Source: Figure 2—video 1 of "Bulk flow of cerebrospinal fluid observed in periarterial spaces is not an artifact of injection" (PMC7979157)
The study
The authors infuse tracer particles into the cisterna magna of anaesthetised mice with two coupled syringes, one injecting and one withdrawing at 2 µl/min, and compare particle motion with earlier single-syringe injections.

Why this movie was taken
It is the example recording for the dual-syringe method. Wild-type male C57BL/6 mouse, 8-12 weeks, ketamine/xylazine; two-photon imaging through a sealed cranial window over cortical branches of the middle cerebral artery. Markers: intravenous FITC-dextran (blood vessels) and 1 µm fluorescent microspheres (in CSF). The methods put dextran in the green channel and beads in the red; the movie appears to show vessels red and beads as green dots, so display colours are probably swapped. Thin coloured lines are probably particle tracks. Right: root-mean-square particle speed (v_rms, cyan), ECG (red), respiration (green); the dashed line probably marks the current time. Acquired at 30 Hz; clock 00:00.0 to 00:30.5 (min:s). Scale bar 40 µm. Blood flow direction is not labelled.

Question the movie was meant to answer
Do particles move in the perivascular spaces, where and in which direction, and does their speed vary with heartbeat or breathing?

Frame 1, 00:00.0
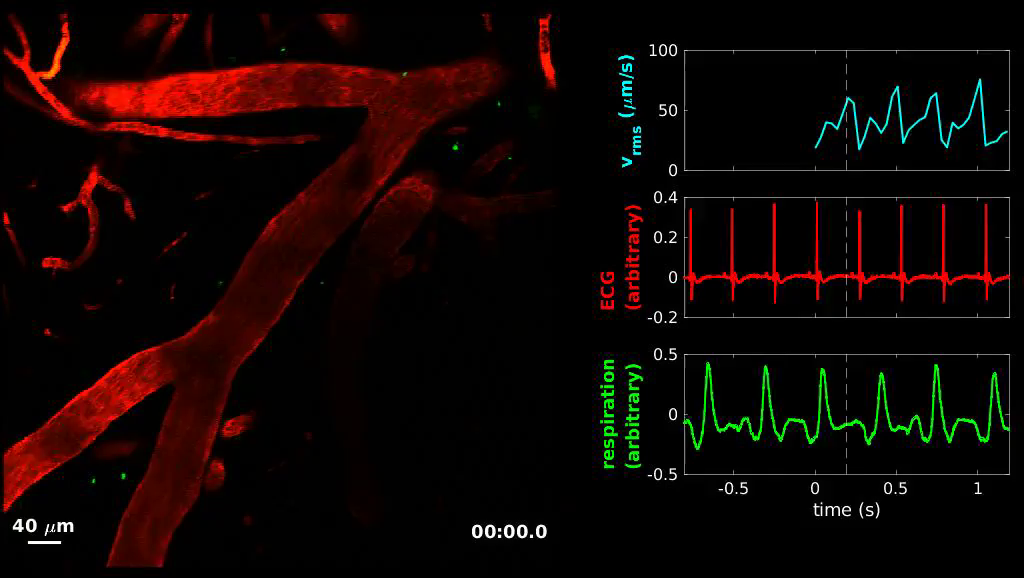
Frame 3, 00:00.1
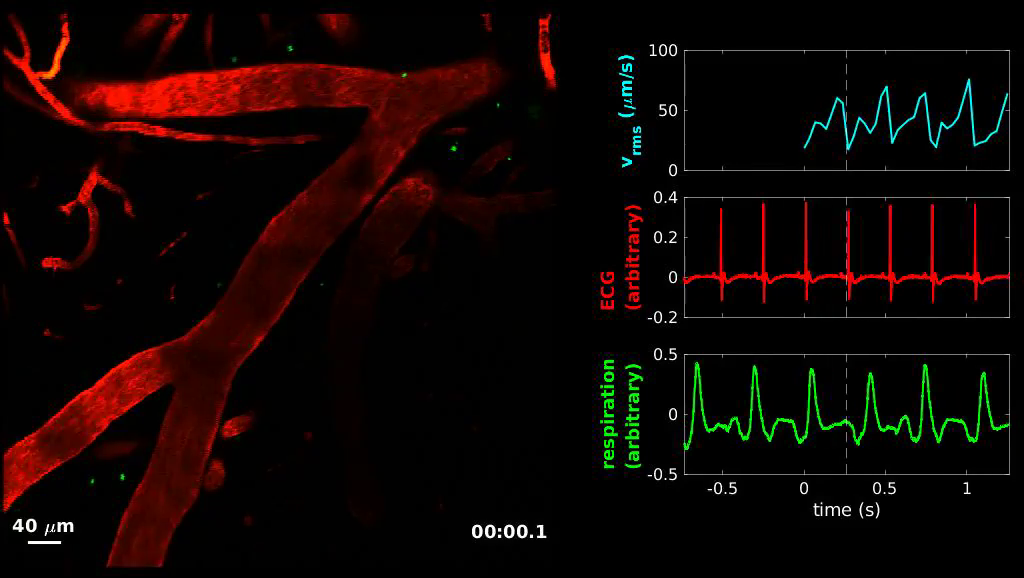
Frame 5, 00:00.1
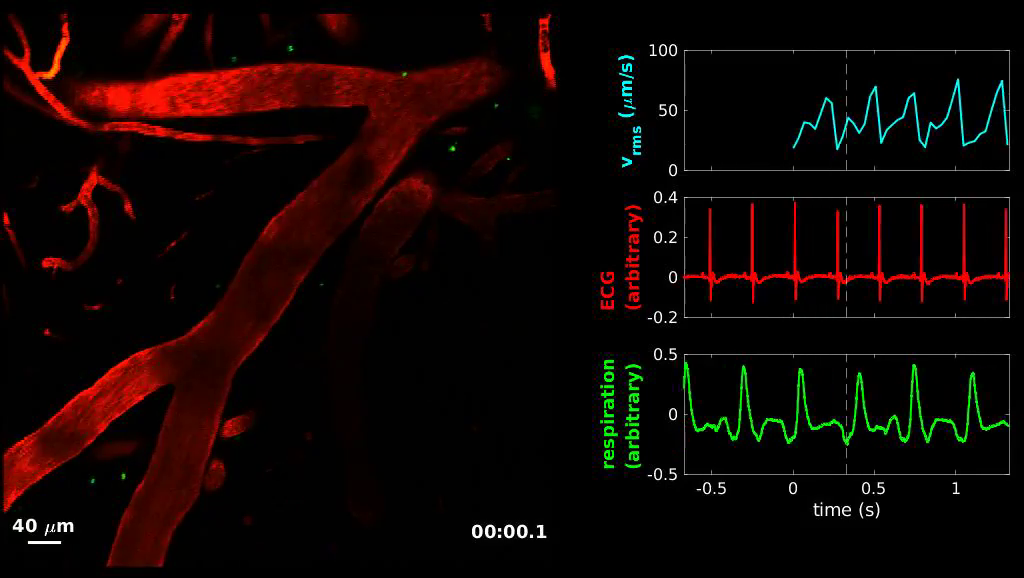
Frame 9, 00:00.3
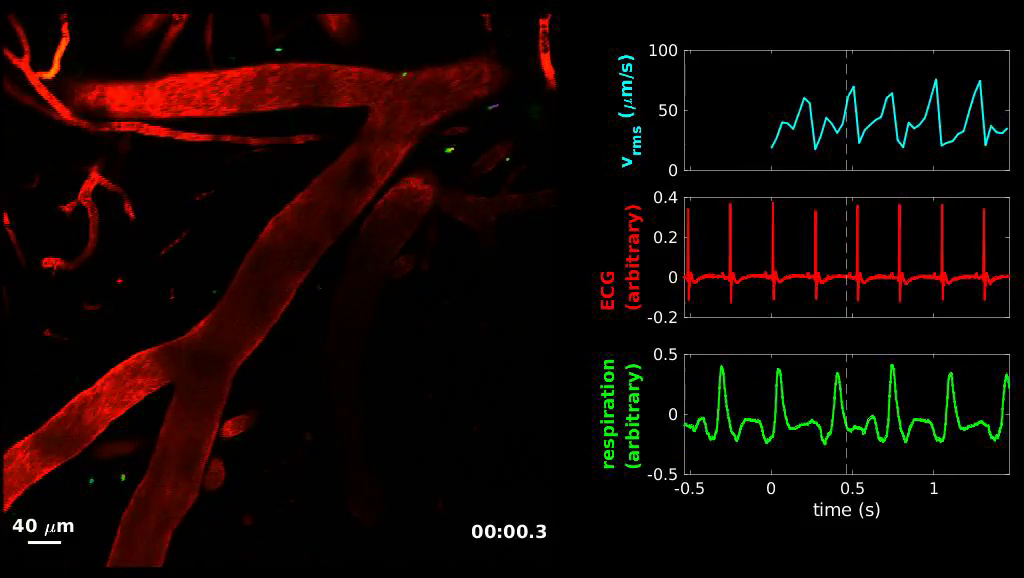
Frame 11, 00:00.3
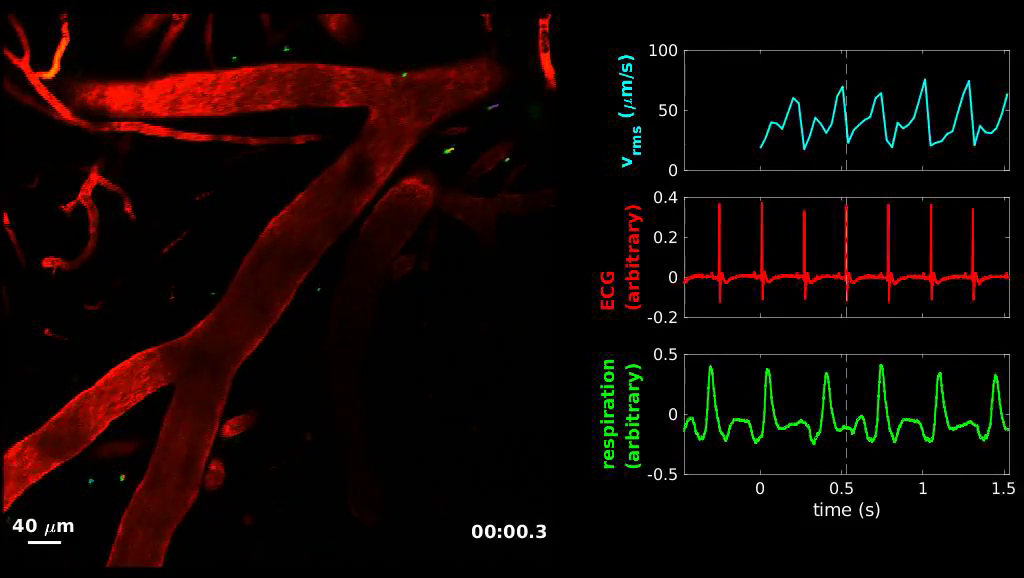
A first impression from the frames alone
The speed waveform turns around: slow climb before the R wave early, sharp rise just after it later. In the frames up to about 78, v_rms mostly climbs late in the beat, peaks just before an R wave and collapses at it. Around frames 489-592 it is lowest at or just after the R wave, jumps to a peak about 0.06-0.07 s later, then decays. Heart rate looks unchanged and the minimum stays near the R wave, so only the position of the peak within the beat moves. Probably the tracked set changes, from beads dominated by a late return stroke beside the upper branch to beads carried forward by the systolic surge. A real change in pulse-wave shape or in the phase between wall and fluid is less likely but not excluded. If the mix of beads is the cause, a population v_rms cannot give a single cardiac phase for CSF flow, which matters for wall-pumping arguments.

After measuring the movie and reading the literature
Speed peak shifts as the tracked beads change
The plotted brain-fluid speed peaks late in the heartbeat at first and early in it later, most likely because a few beads that slosh strongly beside one artery branch come and go, and perhaps also because the tracking software loses their fastest stroke, rather than because the fluid's rhythm changed.

Untested first: the authors' tracking code, their list of beads, wall diameter, and bead-matched averages by channel. The step-limit test that could be run fitted only some windows.

Cerebrospinal fluid beside brain arteries pulses with the heart, and the movie summarises it as the root-mean-square speed of tracked beads. The first reader saw its waveform turn around. That is real. At 0-3.2 s speed peaks at 65 µm/s at cycle fraction 0.82, with 13 of 13 beats alike; at 15.8-20.2 s it peaks at 57 µm/s at 0.28, in 15 of 17 beats. Heart period is nearly constant and the minimum stays next to R. Two peaks trade weight, and the late one leads again at 25-30 s.

Two peaks per beat are what rectified to-and-fro motion gives. Beads above the upper branch move this way: downstream soon after R, then slowly back. In 3 of 3 fits at 0-6 and 27.5-30.6 s they swing 22-26 µm with timing equal to within 0.06 cycle; that small difference exceeds its error. Swings were smaller in between: 7-17 µm in the fits from 14.2 to 27.5 s. Right-trunk beads kept their timing; lower-left beads hint at a shift, near the noise. A change in the tracked beads, as the reader proposed, is the best account, but no bead was fitted well across the whole 16-20 s window.

Bead mix alone leaves one gap. The early bead moves fastest at 0.1-0.3 of the beat and should lift v_rms to about 150 µm/s; the trace reads 30-35 there, yet it matches the return stroke. Drawn tracks in this channel end near R in 16 of 19 cases, and show no clear phase elsewhere (58 ends, p 0.22). This suggests that tracking loses the fast stroke. Against it: a step limit of 5-7 µm per frame lowers the error from 32 to 9-10 µm/s, but omitting the bead gives 12, and the beat shape is missed at 3.2-6 and 25.4-27.5 s. Nine of the 19 ends lie where swings were small, and the early bead rarely carries a line.

If steps are lost, local averages can mislead. Net drift here was downstream in 5 of 6 windows, at most 18 µm/s; my own cut of steps above 150 µm/s made it upstream in 6 of 6. Whether Figure 2g is affected is unknown.

The paper reports only a single averaged peak about 0.05 s after R. The nearest paper opened, PMC6242982, does the same averaging and does not report the switch in the passages read. This is one movie, one mouse, half the frames, and an empirical image-ECG offset.

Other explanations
(a) Bead mix without tracking loss (about 20%): for, region counts change (upper-right beads 0 per frame before 9 s, 2.6-3.0 after 18 s), and the step-limit fit is weak. Against, the early trace lacks the about 150 µm/s systolic peak that the visible bead would add; heavy velocity smoothing or background masking could also remove it, and neither was tested.
(b) Real change in pulse wave or wall-fluid phase (about 10%): against, upper-branch timing differs by only 0.06 cycle between 0-6 and 27.5-30.6 s, and right-trunk rms peaks in the same sixth of the cycle at 0-4.5 s (149 steps) and 15-21 s (112 steps). For, that 0.06 cycle (15 ms) is several standard errors, the late comparison lies in the recovered period and not at 16-20 s, and lower-left beads hint at a shift. Wall diameter was not measured.
(c) ECG-image clock drift (about 5%): against, the minimum stays at R and two peaks trade weight. A 15 ms slip is possible.
(d) Breathing or heart rate (about 5%): RR nearly constant; breathing phase not tested.
(e) Chance: against, 13 of 13 and 15 of 17 beats agree within each window; the windows were chosen by eye by the first reader.
Caveat: image-trace offset -0.28 s is empirical (best r only 0.36; -0.02 s, about one beat away, gives 0.26; best lags of the first and last thirds disagree). Absolute phases depend on it.

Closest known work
Nearest: PMC6242982 (Mestre 2018, opened by passages): cardiac-phase-averaged v_rms and downstream velocity, peak soon after R, fast wall expansion with slow relaxation, backflow in part of the beat in hypertension. Left as new: the v_rms peak changing phase within one recording, and track ends clustered near R in one channel.
PMC7771676 (opened by passages): a bifurcation model with 60-260 µm/s oscillation, outward in systole and reversed in diastole, differing by location. Same: strong local to-and-fro flow. Differs: model only, no tracking bias.
PMC10249285 (opened by passages): peristalsis theory; cites the source; no such analysis in those passages.
PMC6833335: found in search, not opened.
Searches in checks found no report of this. That tracking with limited step size misses fast particles is general knowledge in velocimetry.

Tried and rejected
A first tracker limited to about 8 px per two frames gave upper-branch beads a net 5 µm/s upstream, against the downstream drift in the kymograph; it also failed to reproduce the early trace. Its upper-branch numbers are not used, and its other regions share that limit. An image-trace offset of zero (r 0.19) gave way to -0.28 s. A first count of track endings could mistake bright beads for lines; it was repeated with stricter colours, and the first 8 upper-branch endings were viewed. Fits at 7.2-9 and 20.9-23 s were dropped for large residuals. The step-limit model was expected to reproduce all six windows and did not. Only every second frame was available, so within-beat speeds come from fits over many beats; peak speeds depend on the number of harmonics (263 to 573 µm/s for the same early bead).

